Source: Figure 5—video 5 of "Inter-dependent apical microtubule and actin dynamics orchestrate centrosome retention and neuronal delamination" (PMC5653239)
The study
The authors film cells in the developing chick spinal cord, in slices of embryo kept alive in culture, and use drugs and introduced genes to study the cytoskeleton as newborn neurons leave the neuroepithelium.

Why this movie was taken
It is part of a test of whether taxol, a drug that stabilises microtubules, is effective at 10 µM in these slices. Neural tubes were electroporated at Hamburger-Hamilton stage 10–12, incubated for about 18 h, then cut into transverse slices. Scattered cells carry GFP-GPI (cell membrane, green) and pCIG-Neurog2, which expresses the neuronal differentiation gene Neurog2 and marks the nucleus, also green. Taxol was added at the start of imaging (0 min). Single green view; each image is a deconvolved maximum intensity projection, taken every 10 min; the printed clock runs from 0 to 360 min. No scale bar is visible in the two frames seen, and they do not label which side is apical. A thin coloured strip at the right edge is unexplained.

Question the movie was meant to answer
How do labelled cells, including any that divide, behave over several hours in taxol?

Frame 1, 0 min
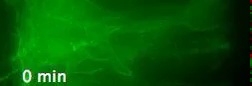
The developing chick spinal cord wall is a pseudostratified neuroepithelium, in which each progenitor spans from the apical surface at the lumen to the basal surface. In this tissue generally, nuclei shuttle along that axis as the cell cycle advances, and progenitors round up at the apical surface to divide. Neurog2 pushes cells to differentiate: the newborn neuron moves its cell body basally, keeps a thin apical process for a while, then sheds its tip and withdraws, relying on actomyosin and microtubules. Taxol locks microtubules into a stable polymer. Dividing cells need dynamic microtubules to build a working spindle, so an effective dose should hold them rounded in mitosis, which makes division a built-in test of the drug.

At 0 min taxol has only just been added, so this is effectively the untreated state. GFP-GPI outlines slender membrane processes, many running along the long axis of the wall, some oblique or crossing. Labelled membrane is densest toward one side, probably where cell bodies crowd basally, while sparse, faint processes reach toward the opposite edge, perhaps the apical one. Strong haze hides individual nuclei, and no cell is clearly rounded for mitosis, so any division or arrest must be judged from later frames.

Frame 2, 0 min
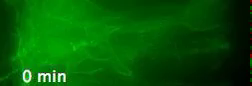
The neuroepithelium has not changed: the clock still reads 0 min, so this is the same time point shown again and no biological time has passed. The GFP-GPI-labelled processes keep the same shapes and positions, including the faint ones reaching toward the sparsely labelled edge, and the slight softening of those faint processes is no more than compression would produce.

The frame therefore says nothing yet about taxol. It can only serve as the baseline: processes extended, no cell recognisably rounded for mitosis. An effect on spindles would have to show later, as a cell that rounds up and then stays round across several 10 min time points instead of dividing.

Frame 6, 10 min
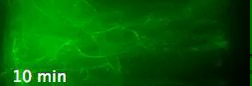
The labelled cells still stretch across the neuroepithelial wall, and ten minutes into taxol none is recognisably rounded for mitosis or divided. GFP-GPI now outlines their processes more clearly: a long, curved one and a kinked one in mid-wall, and a short branched one below them. A small wedge of membrane at the sparsely labelled edge, barely visible before, looks like a process ending on the tissue surface, probably an endfoot.

I would not read this as rapid outgrowth. Processes across the whole wall appear to change together, and the edge of the densely labelled side has moved too, so the slice has probably settled or shifted in focus, bringing other processes into view. Some genuine bending could be hidden in that, but single processes cannot be matched securely to 0 min. Taxol may already be reaching microtubules, but nothing here shows it. This sharper view makes a better reference for later shape changes.

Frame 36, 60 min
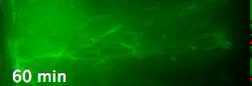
The labelled cells remain elongated across the wall after an hour in taxol, but their processes are rearranging. The deeply curved mid-wall process flattens between 30 and 60 min, and by 60 min a nearly straight strand reaches the densely labelled edge. With faint gaps it can also be followed the other way, into the thin process that has run into the presumed endfoot since 20 min, so it may be one cell spanning the whole wall. The short branched process fades from view by about 50 min, through either withdrawal or loss of focus. A nearby oblique process meanwhile keeps nearly the same position, so slice drift alone is a poor explanation. Cortical actomyosin tension or movement of neighbouring cell bodies could be straightening the strand; stiffer, taxol-stabilised microtubules might contribute, but the frames cannot separate these.

The presumed endfoot looks broader and more splayed from 20 min. A faint broad arc lies beside it from 30 min, is clearest at 50 min, and by 60 min only a narrower partial oval remains. This could be a cell beginning to round up, if that side is apical, or just crossing processes. No division is visible, so mitotic arrest remains untested; the oval must persist to count.

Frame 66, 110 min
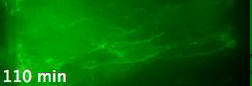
The labelled cells keep remodelling in mid-wall while one attachment at the sparsely labelled edge holds. The suspected rounding cell there does not persist: its oval outline is lost by 70 min, leaving the thin process that has run into the presumed endfoot since 20 min. By 110 min a second strand converges on the same spot, so the 60 min outline was more likely crossing or neighbouring processes than a mitotic cell.

Elsewhere, the bright oblique strand shrinks to a short remnant by 80 min and is no longer recognisable by 100 min, and the strand reaching the densely labelled edge breaks into patches. From 90 min, processes lie more along the wall's long axis. Withdrawal, bending or focus shift could each explain this, since strands cannot be traced securely.

The steady endfoot argues against drift of the whole slice. Its junctions and actin probably anchor it while crowding or cortical tension reshapes the shaft, but nothing here isolates a taxol effect. No cell rounds or divides recognisably, so mitotic arrest remains untested.

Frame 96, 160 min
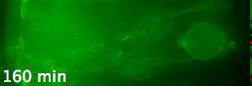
A labelled cell rounds up beside the sparsely labelled edge, the first convincing candidate for mitosis, so that side is probably apical. Its body, not visible at 110 min, appears there by 120 min as a tapered oval trailing a strong process across the wall, and its inner end then draws up until the cell is nearly spherical at 130-140 min. In progenitors generally, the nucleus arrives apically in G2, then cortical actomyosin tension and osmotic swelling round the cell (PMC7423972). GFP-GPI stays concentrated where the process joins, while the process itself thins and is almost lost by 150 min. Mitotic progenitors often keep a very fine basal process, so fading need not mean detachment. The small apical attachment persists. The strands converging there at 110 min may have been this cell's flanks.

No furrow or daughters appear by 160 min, but round cells in the study's DMSO-treated slice also take 30-40 min to divide, so arrest requires longer persistence.

Two dimmer bodies lie deeper in the wall. One has been hazily visible since about 130 min beside a strand that passes the rounded cell. The other, speckled, appears by 160 min with a strand toward the apical edge. Both may be progenitors still spanning the wall.

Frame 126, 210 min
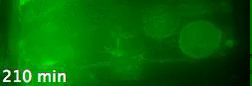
The apical cell stays round and undivided through 210 min, which makes mitotic arrest much more plausible. It has been nearly spherical for 70-80 min at constant size, whereas cells in the study's DMSO-treated slice were round for only about 30-40 min before two elongated profiles replaced them. The membrane concentrated at its basal pole shrinks from 190 min to a small peak at 200 min and is smooth by 210 min, with no furrow or daughters. Taxol-stabilised microtubules probably keep the spindle checkpoint active while cortical actomyosin still holds the cell round. GFP fills the body evenly with no distinct nucleus, as expected after nuclear envelope breakdown, though the projection could mask one. A dying cell could also round up, but this one shows no blebbing or fragmentation.

A small gap opens between the body and the persistent apical spot, so that spot is either joined by an unseen neck or belongs to a neighbour.

The speckled second cell body, farther from the apical edge, rounds by 200-210 min. It may be entering mitosis before completing apical migration, but that needs time to confirm. The other, hazy mid-wall body stays where it was, beside a strand that still runs past the apical cell.

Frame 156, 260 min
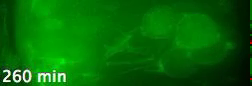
The apical cell remains undivided at 260 min, about two hours after rounding, strengthening the case for taxol-induced mitotic arrest. It keeps roughly its full size with no furrow. By 240-260 min its outline becomes less smooth and tapers toward the apical spot, so cortical tension may be easing or neighbours may be pressing on it. Early mitotic slippage is possible, but no re-formed nucleus is visible.

The second cell also stays roughly round, for 50-60 min, without reaching the apical edge. Its GFP-GPI speckles could be internal membrane or surface membrane seen face-on. Its mitotic identity remains tentative.

Beside the arrested cell, a curved outline leading to the apical spot appears at 240-250 min, and by 260 min there are two overlapping rounded outlines, the more basal one ending in a bright junction where processes converge, as when the first cell rounded. Over the same 10-20 min the hazy mid-wall body disappears from its place of about two hours, little more than a cell diameter farther from the apical edge. The simplest reading is that this progenitor has moved its body apically along its process, so taxol still permits apical migration, but a focus change or a separate cell is possible. The outlines are unlikely to be daughters, because the first cell has not shrunk.

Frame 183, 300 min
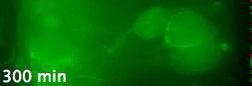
A third labelled cell rounds up against the apical side while the first still fails to divide, so rounded cells are now accumulating, as expected if taxol blocks mitotic exit. Two overlapping outlines remain beside the first cell through 280 min, one with a membrane-rich basal pole and one reaching the apical spot, and merge into a single smooth contour by 290-300 min. This is probably one cell whose soma catches up with its already widened apical part, although a fourth cell lying behind cannot be excluded. The basal pole shortens by 280 min and then smooths, repeating the first cell's rounding, probably through cortical actomyosin contraction. The processes that met there fade too.

The first cell, now round for about 160 min, regains a smooth outline, which weakens my suggestion of early mitotic slippage. It shifts basally by about a quarter of its width. The apical spot moves the same way by roughly half as much, so part of this is tissue displacement and the rest may be pushing by its neighbour. The bright line between them is best read as two GFP-GPI membranes pressed together, not a furrow, because the first cell keeps its size.

The second cell stays undivided but becomes egg-shaped, tapering into a thinning basal process, so its mitotic identity remains uncertain.

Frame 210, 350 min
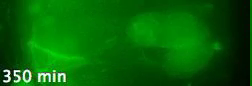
At least three rounded cells remain undivided at 350 min, as expected if stabilised microtubules keep the spindle checkpoint on. The first has been round for about 210 min, the second for about 140 and the third for about 60. None shows a furrow, daughters or blebbing. Their shared borders blur by 350 min along with other detail, so this is probably focus loss rather than fusion.

The second cell becomes rounder again by 320 min, favouring mitosis. Its mottled interior and later brighter patch could be internal membrane or a re-forming nucleus, so slippage stays open.

At 320-330 min a strand runs almost the whole way from a splayed foot at the basal edge to the basal side of the third cell, so that cell probably keeps its basal attachment while rounded, and the earlier fading of its processes need not mean detachment. The second cell's thin basal process turns beaded at 310 min, then at 330 min runs through a swelling toward the same strand, so the foot's owner is not certain. Beading could reflect membrane tension or early degeneration. The apical part of the strand fades from 340 min, but the basal foot and apical spot persist, so adhesion outlasts blocked division.

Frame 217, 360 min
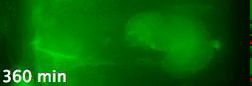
The three rounded cells reach the end of the recording still undivided, after roughly 220, 150 and 70 min, with no furrow, daughters or blebbing. In the study's DMSO-treated slice round cells gave way to elongated profiles after about 30-40 min, so all three outlast that. Repeated rounding without division is what an active spindle checkpoint would produce on taxol-stabilised microtubules, so 10 µM is probably effective here. The movie shows neither chromosomes nor spindles, so arrest remains an inference. The third cell's shorter rounding is the weakest evidence.

The second cell's basal border sharpens and its bright internal patch gives way to irregular specks near that border. This weakens my suggestion of a re-forming nucleus and favours GFP-GPI in folded or internal membrane, although a focus change may contribute.

The basal foot and the strand leading from it persist, with faint traces still running toward the third cell, while the second cell's basal process is reduced to a small remnant. This favours the third cell as the foot's owner. The apical spot also persists, so cell attachments apparently survive while division stalls.

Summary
In the spinal cord neuroepithelium, progenitors span from apical to basal surface, bring their nuclei apically and generally round up there to divide. Rounding needs cortical actomyosin and osmotic swelling, whereas chromosome separation needs dynamic microtubules, which taxol stabilises. At 0 min the labelled cells are slender processes with no clear mitotic body. Processes rearrange over the first 110 min, while an attachment at the presumed apical edge holds. Around 120-140 min a first cell rounds beside that edge, drawing in its thick basal process, and then stays round. A second cell, farther from the edge, rounds by 200-210 min. A third appears beside the first at about 260 min, just as a hazy body leaves mid-wall, and is smooth by 290-300 min. It first shows as two overlapping outlines, so a fourth cell cannot be excluded. None shows a furrow or daughters by 360 min. The spindle checkpoint is probably holding them in mitosis: taxol appears to block exit while leaving rounding, and probably apical migration, possible. A basal foot, whose strand leads toward the third cell, and an apical spot remain visible at the end.

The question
The movie answers largely, by inference. Labelled cells still reshape their processes and round up in taxol, but none visibly divides. The first cell, round by 130-140 min, keeps its size and is undivided at 360 min, about 220 min later. In the study's DMSO-treated slice, labelled with GFP-GPI, two cells were round for only about 30-40 min before being replaced by elongated profiles, as division would produce. In its nocodazole slice a cell stayed round from 50 to 240 min, like the cells here. This supports taxol being effective at 10 µM. The first cell is strong evidence, the second moderate and the third, round for about 70 min, weak. Late blurring limits identification of individual cells, and no chromosomes or spindles are labelled. The control slice lacked the stated Neurog2 label, so it is not a perfect match.

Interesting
1. The second cell rounds without its body reaching the apical edge. A strand ran from it toward that edge at 160 min, so it may still be attached there. A cell in the DMSO slice was also round in mid-wall at one time point, with a round cell at the apical side 10 min later, so rounding early is not in itself a taxol effect; staying there may be. In zebrafish retina, nuclei still reach the apical side without microtubules (PMC2791877), which makes a crowded path or Neurog2 worth considering beside a taxol effect on migration. Confidence is moderate. Phospho-histone H3 and an apical junction marker, with and without taxol or Neurog2, would test this.

2. The first and third cells both have a membrane-rich basal pole that becomes smooth as they round. Round cells in the DMSO and nocodazole slices have a similar pole, so it looks like part of ordinary rounding rather than a taxol effect. Process membrane may be taken into the cell surface. I am fairly sure of the pattern, less so of the mechanism. Photoconverting membrane in the process and inhibiting myosin or endocytosis would separate the possibilities.

3. The apical spot persists for hours beside rounded cells, and at 320-330 min a strand joins a basal foot almost to the third cell. This cell may therefore stay anchored at both ends while its division stalls, though overlap with the second cell's process leaves ownership uncertain. Sparse labelling, three-dimensional imaging and N-cadherin or laminin staining would show whether each arrested cell stays anchored.

